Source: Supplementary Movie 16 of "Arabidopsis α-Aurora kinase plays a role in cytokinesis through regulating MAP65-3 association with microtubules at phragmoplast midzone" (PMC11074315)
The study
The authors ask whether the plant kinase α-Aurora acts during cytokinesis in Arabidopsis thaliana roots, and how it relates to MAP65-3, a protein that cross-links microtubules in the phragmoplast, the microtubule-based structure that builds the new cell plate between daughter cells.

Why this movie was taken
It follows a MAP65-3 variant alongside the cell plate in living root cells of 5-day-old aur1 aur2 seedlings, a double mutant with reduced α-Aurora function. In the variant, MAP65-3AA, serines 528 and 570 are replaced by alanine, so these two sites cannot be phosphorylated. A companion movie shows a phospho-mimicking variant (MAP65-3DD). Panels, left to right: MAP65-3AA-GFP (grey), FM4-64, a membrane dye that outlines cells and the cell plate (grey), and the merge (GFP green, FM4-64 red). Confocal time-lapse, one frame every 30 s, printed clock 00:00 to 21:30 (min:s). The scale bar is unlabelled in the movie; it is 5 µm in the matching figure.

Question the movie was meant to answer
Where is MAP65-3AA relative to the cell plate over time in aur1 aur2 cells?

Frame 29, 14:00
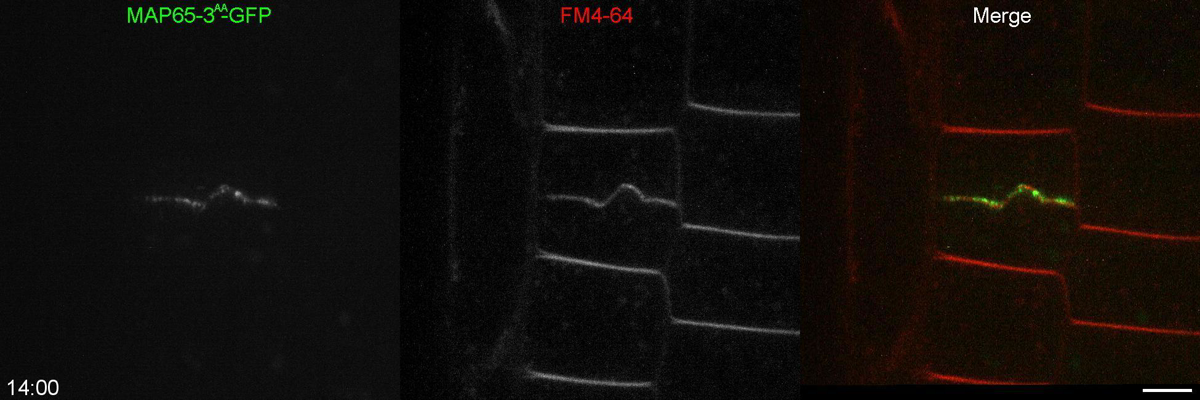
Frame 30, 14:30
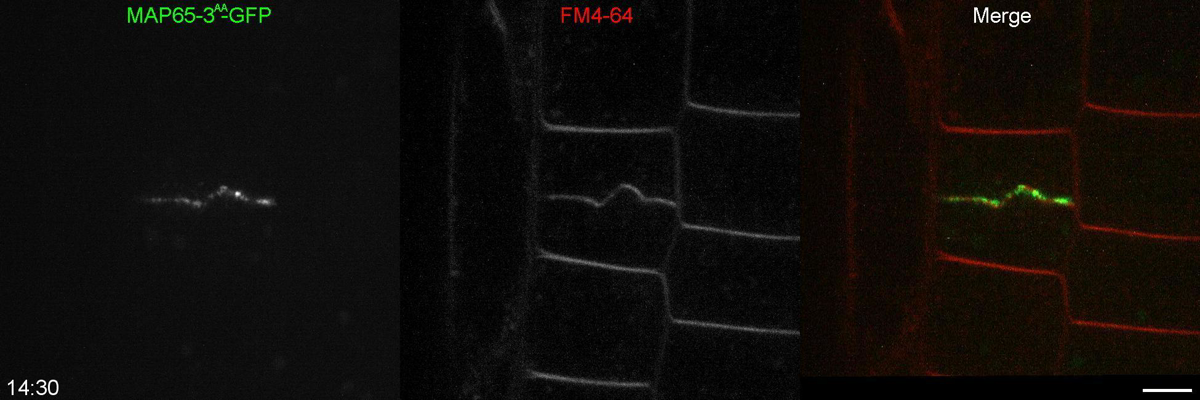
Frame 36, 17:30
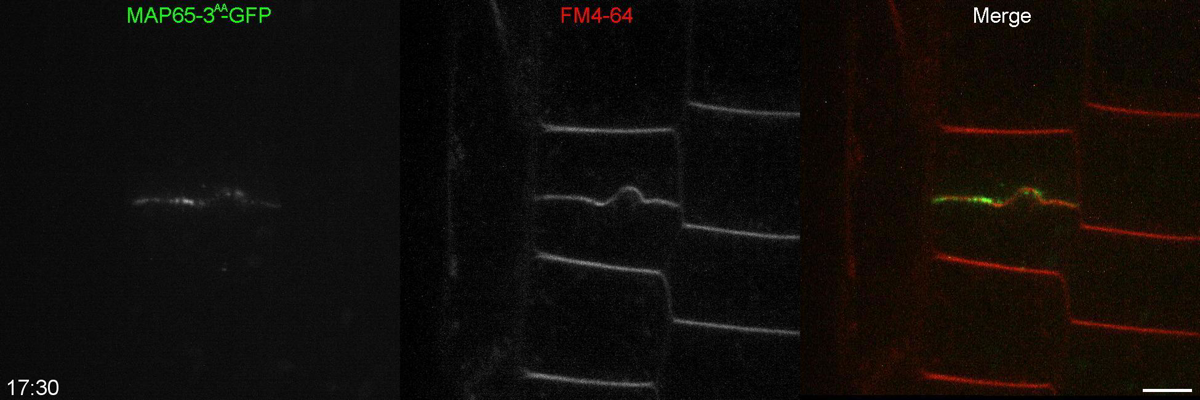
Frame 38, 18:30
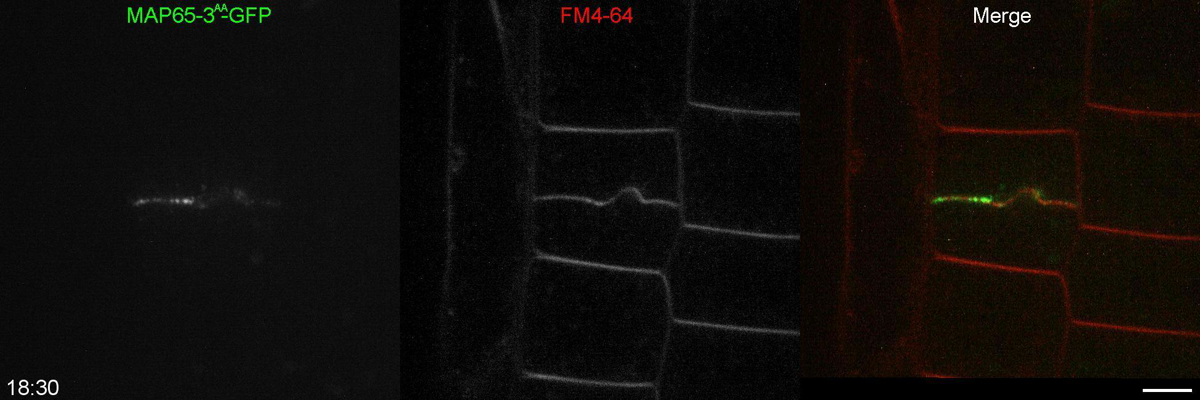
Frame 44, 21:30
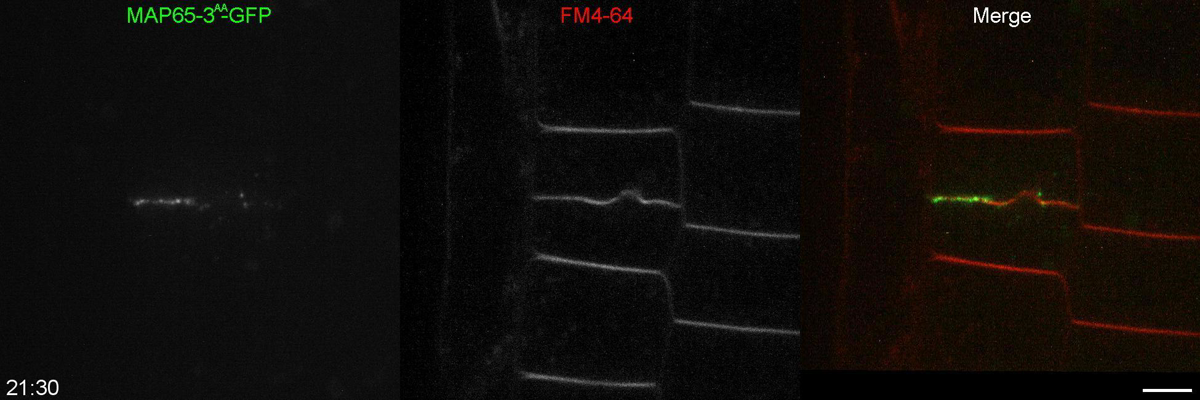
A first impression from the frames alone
Small MAP65-3AA particles appear off the plate while the old plate is losing label. Frames: from 17:30 to 20:00 small isolated MAP65-3AA puncta appear in cytoplasm beside the trough and peak, sometimes on both daughter sides in one frame (19:00, 19:30). They change position between frames and are at most sparse before 17:30. The notes describe only a haze over the peak. Inference: their timing and position suggest that the variant may leave partly as particles, such as short cross-linked microtubule pieces or clusters, instead of only as single molecules. Binding to microtubules growing from the daughter nuclei, vesicle-associated protein and noise are alternatives. Removal of intact bundles would be a way to clear a cross-linker that cannot be phosphorylated at these two sites.

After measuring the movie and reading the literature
Real MAP65-3 dots off plate, cause untested
In one dividing root cell, small bright MAP65-3AA dots appear in the cytoplasm as part of the cell plate loses its label, and similar dots occur in one cell with the phospho-mimicking protein, but nothing shows that they are pieces carrying the protein away.

The tests that would give the dots a cause are missing or negative: this movie has no microtubule channel, no dot is seen leaving the plate, and in the one movie with both dots and tubulin (S15) only 3 of 11 spot measurements showed even slight tubulin enrichment.

As a plant cell finishes its cell plate, MAP65-3 normally leaves the older part. Here the non-phosphorylatable MAP65-3AA stays long, then fades from the right half and dome after about 15 min while rising on the left.

The dots are real in this one cell. A matched detector finds 4 weak hits in frames 5-34 and 24 in frames 35-44; about ten of the latter are faded plate pieces, removed by eye, leaving about 14. They are about 0.3-0.5 µm wide, cover several scan lines and recur. Upper and lower neighbours give none; the right neighbour has a weak recurring spot, so restriction to the dividing cell is strong but not complete. Dots away from the walls have no FM4-64 counterpart. They lie on both daughter sides at 19:00 and 19:30, as the first reader said.

Departure as particles is not supported. The best dot moves a net 0.23 µm in 2.5 min, which looks confined rather than expelled. Similar dots occur with phospho-mimicking MAP65-3DD in S15, so in that cell the missing sites are not required; but this is 1 of 2 DD movies, since S17 shows none, and the other AA movie (S14) shows none by eye. One cell per genotype cannot rank genotypes. Some measurements favour the first reader: the dot total in frame 40 is only 3% of in-plane plate label but close to what the right side loses per frame, and diffuse signal rises slightly late. Flux is therefore untested, not excluded. Ordinary exchange (published half-time 213.7 s) could also move label along the plate.

My leading explanation is MAP65-3 on sparse microtubules or short bundles beside a dismantling phragmoplast (about 40%), from confinement and faint line-like signal. Tubulin-free clusters or vesicle-associated protein come next (about 30%), supported by the S15 tubulin result.

The source paper's text and Fig. 7 do not mention the dots; Fig. 7d ends at 17:00. Its punctate signal in Fig. 3d is on phragmoplast microtubules. I did not open its other figures or the Supplementary Information PDF. Nearest elsewhere, PMC10355833 describes MAP65-3 persisting on plate branches, not off-plate dots in the passages read. What remains is a real but small observation, in one cell, whose proposed meaning is unsupported.

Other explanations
1. Tubulin-free MAP65-3 clusters or condensates, or vesicle-associated protein: about 30%. For: round spots, 8 of 11 without tubulin enrichment in S15. Against: no FM4-64 spot, which argues only against FM-labelled endosomes.
2. Removal of MAP65-3AA as particles or cross-linked fragments (first reader): about 13%. For: timing and place; a dot total in frame 40 similar to one frame's loss from the right side; a slight late rise of diffuse signal near the plate. Against: no dot seen leaving the plate; A has no net outward movement; similar dots with DD in one cell; left-side gain equals about 58% of right-side loss (frames 30-43), which exchange could produce (AA FRAP half-time 213.7 s in the paper), though focus change is not excluded. One plane and 30 s frames cannot test flux.
3. Parts of the curved, tilted plate in cross-section: about 8% for late dots; likely for most dots above the dome in frames 1-4. Does not fit dots 3 µm away with no FM4-64 signal.
4. Unrelated small fluorescent bodies: about 7%. For: weak recurring spots in the right neighbour. Against: late clean dots are up to three times stronger in SNR and cluster in time.
5. Noise or hot pixels: about 2%.

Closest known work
Nearest, opened: PMC11074315 (source): MAP65-3AA retention, slow turnover, and punctate signal along phragmoplast microtubules in aur1 aur2. Same protein and cells; what is left as new is only late dots 1-6 µm off the plate. PMC10355833 (opened, passages): MAP65-3-GFP persists and marks plate branches in sac9-3, and shrinks and disappears in wild type; off-plate particles not in those passages. PMC9643714 (opened, passages): osmap65-3.1-defective rice cells have many microtubules radiating from daughter nuclei, and none obvious in wild type; not MAP65-3 dots. PMC6408805 (opened, passages): MAP65-3 narrowly at the phragmoplast midplane. PMC3578873 (abstract only): MAP65-1/4 limit bundle depolymerization in vitro, a lead only.

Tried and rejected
First detector measured distance from a ridge that jumped to the lower wall; corrected in checks. Automated counts in a check, and for S15 in a check, contain hot pixels, plate dropouts and a bright second object, so they are not used; S15 rests on zooms and spot intensities. S15 distances assume 0.1 µm per pixel because its scale bar was not read, and its interior dimming was judged by eye; its dots begin before the interior is clearly dim. S14 and S10 were judged by eye only. Diffuse signal near the plate minus a far cell was 1.4-2.3 units throughout, rising from about 1.4-1.8 to 2.2 late, no higher than at the start. Tests needed and not possible here: tubulin in the same cell, fast 3D tracking, more AA cells at this stage. Searches found no report of such particles; open-access titles and abstracts only.

